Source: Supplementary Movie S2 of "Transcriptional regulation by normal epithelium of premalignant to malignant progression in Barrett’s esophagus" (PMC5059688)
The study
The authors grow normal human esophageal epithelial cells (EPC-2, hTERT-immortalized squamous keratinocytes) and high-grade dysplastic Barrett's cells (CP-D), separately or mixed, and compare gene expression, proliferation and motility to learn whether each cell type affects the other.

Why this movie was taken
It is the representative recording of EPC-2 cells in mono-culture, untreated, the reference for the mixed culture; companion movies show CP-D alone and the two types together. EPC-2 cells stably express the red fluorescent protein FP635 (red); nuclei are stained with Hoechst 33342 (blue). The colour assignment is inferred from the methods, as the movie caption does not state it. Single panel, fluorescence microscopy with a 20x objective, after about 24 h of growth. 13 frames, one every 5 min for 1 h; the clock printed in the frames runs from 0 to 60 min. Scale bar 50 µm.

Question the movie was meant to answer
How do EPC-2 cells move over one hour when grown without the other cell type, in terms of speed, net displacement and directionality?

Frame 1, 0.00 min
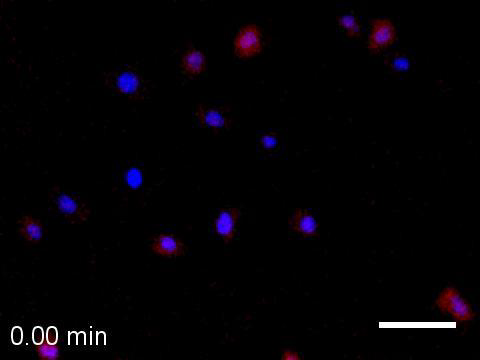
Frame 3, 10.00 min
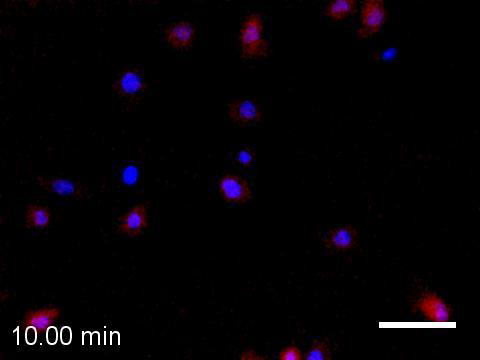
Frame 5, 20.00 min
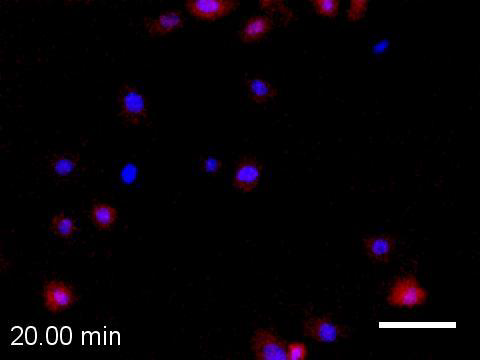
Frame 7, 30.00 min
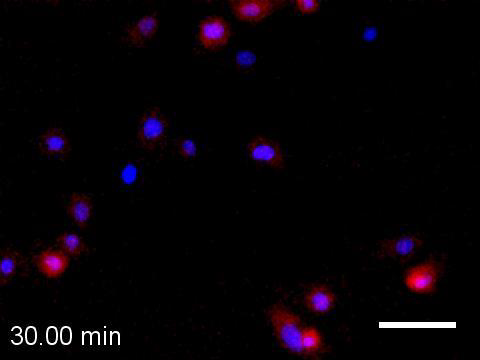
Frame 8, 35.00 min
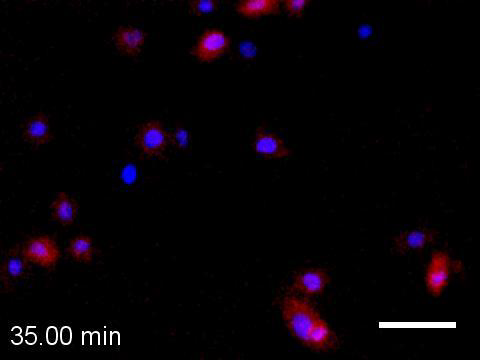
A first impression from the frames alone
One small cell turns the same way almost every step and comes close to a full loop in an hour. Seen in frames (positions estimated by eye from the contact sheets): the heading goes toward the left side, then up, right, down and back toward the lower left. That is roughly 340 degrees of cumulative clockwise turning, with about 10 of 11 successive turns in the same direction and no obvious loss of speed. The notes record only that it doubles back after 40 min. Inference: this could be intrinsic handed steering, such as an off-centre protrusion always renewed on one flank, or a run of ricochets. The second reading has support, because the neighbours at about 30-35 and 45-50 min lie on its left or ahead and it turns right each time. Turning is already mostly clockwise in the gaps between contacts, which favours some intrinsic bias. It is one cell chosen after the fact, so chance remains possible.

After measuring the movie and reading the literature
One esophageal cell nearly closes a clockwise loop
One of 21 tracked normal esophageal cells turned the same way in 10 of 11 steps and almost closed a loop in an hour, but other cells turn both ways and veer from cells ahead of them, so a built-in handedness is not shown.

What cannot be shown comes first: whether this cell steers by itself. That needs the same cell alone for hours with its front visible; the movie gives one hour, dim cytoplasm and only four turns without a nucleus within 25 um.

The path itself is real. In 1 of 15 mobile EPC-2 tracks of Movie S2, a small FP635-dim cell turns clockwise in 10 of 11 steps, 342 degrees in total, at 2.2 um/min with a directionality ratio of 0.30. Jitter, other thresholds, drift and a swap with the larger neighbours do not explain it. None of 6 mobile EPC-2-like tracks in the co-culture movie does the same; the CP-D cells are too slow to ask.

The other 20 tracks show no common handedness: 85 of 187 turns are clockwise. They do repeat the side of the last turn (0.20, p=0.006), also away from neighbours (0.23), but the memory is lost by the second turn and is not significant in co-culture alone. The chance that some track is this one-sided is 0.09-0.40, and that some track turns this far is 0.12-0.25. Both together come at 0.01-0.07, depending on memory and tracks counted. That last range goes against pure chance, though the joint criterion was set after the cell was seen.

Neighbours matter in part. With the nearest nucleus close and in front, other cells turned away in 19 of 22 cases and this cell in 3 of 3, including its sharpest turn beside the bright cell. Those three turns supply 123 of 342 degrees. Against ricochets alone, a repulsion regression over all bearings was not significant and predicted at most 53 degrees, and all 4 turns free of close nuclei were also clockwise. Four of four is not significant. Another cell has 8 of 8 such turns, one of 21 inspected.

I therefore favour a mixture of short turn memory, frontal avoidance and chance (65%), over a lasting one-sided state in this cell (20%) or ricochets alone (13%). Causes are inferred.

The paper plots speed, displacement and directionality ratio but not turn direction; Fig. 4 includes EPC-2 cells with ratios as low as this. The nearest paper I opened, PMC7067805, sorts human skin keratinocytes into left- and right-turning over 30 min; avoidance before touching is known in fish keratocytes (PMC6396918). What is left is one near-loop by one esophageal cell, of low interest without isolated cells filmed at 1-min intervals.

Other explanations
1. Lasting one-sided steering in this cell, about 20%. For: 4 of 4 turns with no nucleus within 25 um are clockwise (mean -22 degrees); cell 12 has 8 of 8 (mean -29); turn size is not significantly related to neighbour distance (rho -0.26, p=0.43). Against: 4 of 4 is not significant (sign test 0.125), and 8 of 8 is one of 21 tracks inspected (0.008 for that cell, about 0.16 over all; inference). Turning grows with time (rho 0.62, p=0.04) rather than staying constant. Front and rear are not resolved.
2. Ricochets alone, about 13%. For: the 19/22 and 3/3 frontal cases above; nearest nucleus on the left at 8 of 11 vertices, right turn at 7 of those. Against: only 4 of 11 vertices have the nearest nucleus left and in the front half; the side is wrong at frame 2, and frames 6 and 12 have it behind. Over all near bearings this cell turns away in 5 of 7 and others in 23 of 34. A distance-weighted repulsion regression over all bearings was not significant (p 0.10-0.18), predicts -31 to -53 degrees and does not match the cell step by step (r about 0). Nuclei, not cell edges, were measured.
3. Tracking error, drift or swap: under 2%.
4. Shared EPC-2 chirality: under 3%; cells 0 and 1 turn mainly counter-clockwise (9/11 and 8/11).

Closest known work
Nearest, passages opened: PMC7067805. Freely migrating human epidermal keratinocytes at low density were sorted into left-turning (13) and right-turning (18) over 30 min, with higher keratin flow at the opposite rear corner. Same: single human keratinocytes turning either way. Left as new: an esophageal line, one near-complete loop over 1 h, and a turn-sign count.
PMC6396918 (passages opened): fish keratocytes on gels turn before touching. Same: avoidance; differs: species, soft substrate, pairs.
PMC6392322 (passages opened): mouse fibroblast turning-angle models with heterogeneous rotational noise; no turn-sign memory in passages read.
PMC3914815 (passages opened): collagen XVII loss makes keratinocyte migration less directed; no loops in passages read.
PMC3341393 (passages opened): laminin-332 trails of keratinocytes; no looping tracks found.
PMC9729015, PMC6527183 (not opened): population chirality of endothelial cells on micropatterns, unlike the balanced turning here.
From memory, not retrieved: circling keratinocytes with altered integrin beta4, BPAG1e or laminin-332.

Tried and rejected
Jitter, thresholds, drift and swap do not remove the loop. Population handedness is absent. Repulsion regression at 5, 10 and 15 um decay is not significant, although the front-half count is 19/22; both are reported because they disagree. Near versus free turns in this cell at 20, 22 and 25 um: clockwise mean in all, larger when near (-36/-35/-37 against -28/-27/-21), too few to test. The family-wise chance calculation was redone with true track lengths and sign memory. CP-D movie rejected as a turning control.

